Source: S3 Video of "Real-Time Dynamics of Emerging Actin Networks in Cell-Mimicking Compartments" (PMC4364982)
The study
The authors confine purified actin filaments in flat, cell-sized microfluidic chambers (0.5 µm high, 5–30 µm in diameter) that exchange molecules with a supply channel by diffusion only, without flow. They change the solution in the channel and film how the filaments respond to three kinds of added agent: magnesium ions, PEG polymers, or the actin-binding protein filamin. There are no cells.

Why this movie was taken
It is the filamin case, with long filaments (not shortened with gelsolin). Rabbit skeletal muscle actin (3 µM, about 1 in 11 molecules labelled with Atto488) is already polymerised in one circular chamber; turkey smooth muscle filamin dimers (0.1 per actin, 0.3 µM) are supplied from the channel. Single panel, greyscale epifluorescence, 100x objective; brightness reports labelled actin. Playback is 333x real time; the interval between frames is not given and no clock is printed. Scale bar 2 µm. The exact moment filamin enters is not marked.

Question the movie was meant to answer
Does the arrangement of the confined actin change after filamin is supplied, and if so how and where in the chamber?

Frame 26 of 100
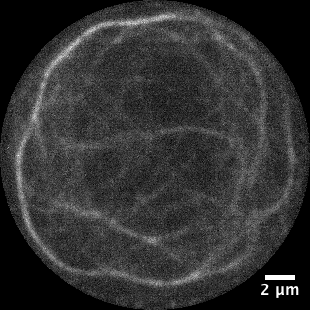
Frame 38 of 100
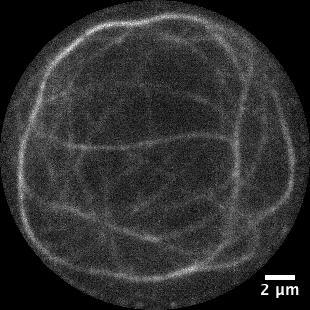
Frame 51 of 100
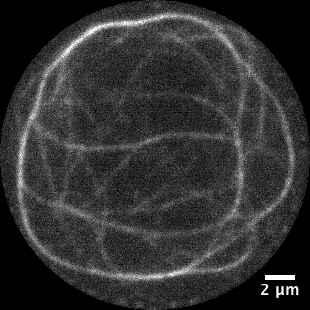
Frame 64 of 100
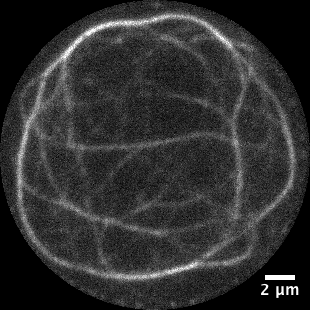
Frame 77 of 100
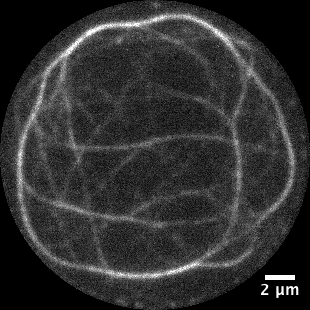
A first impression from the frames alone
Early undulations of the wall cable become permanent dents. Seen: as the left cable condenses (about frames 17-26) it still swings and dips inward. From then on the same left and top dips stay to frame 100, although the bridge's link beside the left dip weakens by frame 64 and a new strand forms nearby. Known: an uncrosslinked elastic filament in a round chamber should relax toward the gentlest curve along the wall. Inference: crosslinking while the filaments are bent may lock a thermal shape into the bundle, so the ring records its moment of assembly. Filaments of unequal length, or a hidden steady pull from thin strands, could give the same shape.

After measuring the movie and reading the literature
Early bends in an actin ring persist
In one tiny chamber, as filamin gathered loose actin filaments into a ring, two inward bends appeared while the ring was forming and both stayed in place to the end of the movie, but their curvature still grew after the ring formed and what holds them was not tested.

The cause is untested: nothing in these files cuts a strand or removes filamin, and dent formation is seen in one chamber only. The junction test also failed in this movie (p = 0.16, 17 strands).

The observation itself holds, for 2 of 2 named dips in 1 ring. Before about frame 16 there is no single left cable but several faint strands that swing and merge. From frame 17 the left trough stays at 157-162 degrees, about 1.8 µm from the wall, to frame 100. The top dip is present at frame 17 and deepens from 4.3 to about 6.9 pixels, mostly by frame 26. Both are truly concave. Swinging is clear on the left flank only: 1.22 pixels between frames early and about 0.3 late, against at most 0.26 for a synthetic motionless ring. The top dip shows no clear swing. Late motion remains above the noise floor, so complete freezing is not shown.

The interpretation, a locked thermal shape, is partly supported. In favour, the shape is close to final within about ten frames of merging. The left dip also predates a detectable bridge link and outlasts its weakening, from contrast 12.6 to about 6, barely above control. Against a pure snapshot, the left curvature grows from -0.92 to about -1.5 and the top from -1.09 to about -1.46, the top almost entirely before frame 50. Yet left depth does not grow; it ends slightly shallower than at frames 25-31. Strands near the left dip brighten meanwhile, which is a coincidence in time and not evidence of pull.

S6, a different chamber by its wall specks, keeps much of its outline from frame 42 to 90. However, its left side moves in by 5.5 pixels over the movie and its concavity varies. Its low-curvature places coincide with junctions (p = 0.03), but with five strands. Its top bend lies near the same angle as ours, so an inlet effect is unlikely but not excluded; both rings stand off the wall.

The paper already attributes curved filamin bundles to filamin flexibility and 'bent conformations of long filaments within confinements' and reports that networks survive 12 h. Fig. 2c appears to show this chamber with both dents. In the material opened, the dents are not tracked. A review describes alpha-actinin bundles that stay partly bent after 1000 s of bending. What is new is a small time course in one chamber.

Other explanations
1) Pure frozen thermal undulation of one cable (about 15%). For: positions set by frames 17-24; motion decays on the left flank. Against: before frame 17 there are several strands, not one undulating cable; the left curvature goes on growing; the top dip shows no clear swing. 2) Steady pull from strands alone (about 20%). For: strand fan, S6 junction match, curvature growth. Against: dips precede bright strands; p = 0.16 in this movie; left depth constant or falling. Faint strands below detection cannot be excluded. 3) Wall defect or inlet effect (about 7%). For: S6 also has a concave site near the top (92 vs 97 deg), and the inlet position is unknown. Against: dips stand 1.4-1.8 µm off the wall, S6 about 3.7 µm off it there; S6 has no concave site at 156 deg. 4) Drift, focus or tracing artefact (<3%): static specks stay put and the synthetic static ring is quieter; repeated frames not tested.

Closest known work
Nearest: PMC4364982 (source, opened): same chamber and the same general cause for curved filamin bundles. What is left as new is only the time course of two dents: onset at merging, persistence, and later curvature change. PMC6432226 (review, opened): describes Strehle et al., where alpha-actinin bundles held bent for 1000 s stay partly bent and uncrosslinked ones recover; same principle, but an imposed force and another crosslinker. PMC5187503 (opened): bundle networks arrested by entanglement; about bundle size, not shape. PMC8050101 (opened, passages): crosslinked actin in vesicles, smoothly curved versus kinked bundles; no locked dents in the passages read. PMC6341221 (opened): loosely related. PMC11009352 (abstract only): kinetic trapping in VASP droplets.

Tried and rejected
S6 as the same chamber later: rejected, wall specks do not match (zero-shift correlation -0.09; 0.31 at best rotation, like unrelated movies). Concave sites coincide with junctions in the main movie: not significant (p = 0.16, 17 strands), against p = 0.03 with 5 strands in S6; two tests, so the S6 value is weak. Bottom arc beyond about 255 deg not used: the trace jumps between two strands. S1 and S2 show angular networks and S9 one short bundle without a ring, so they do not test dent memory.

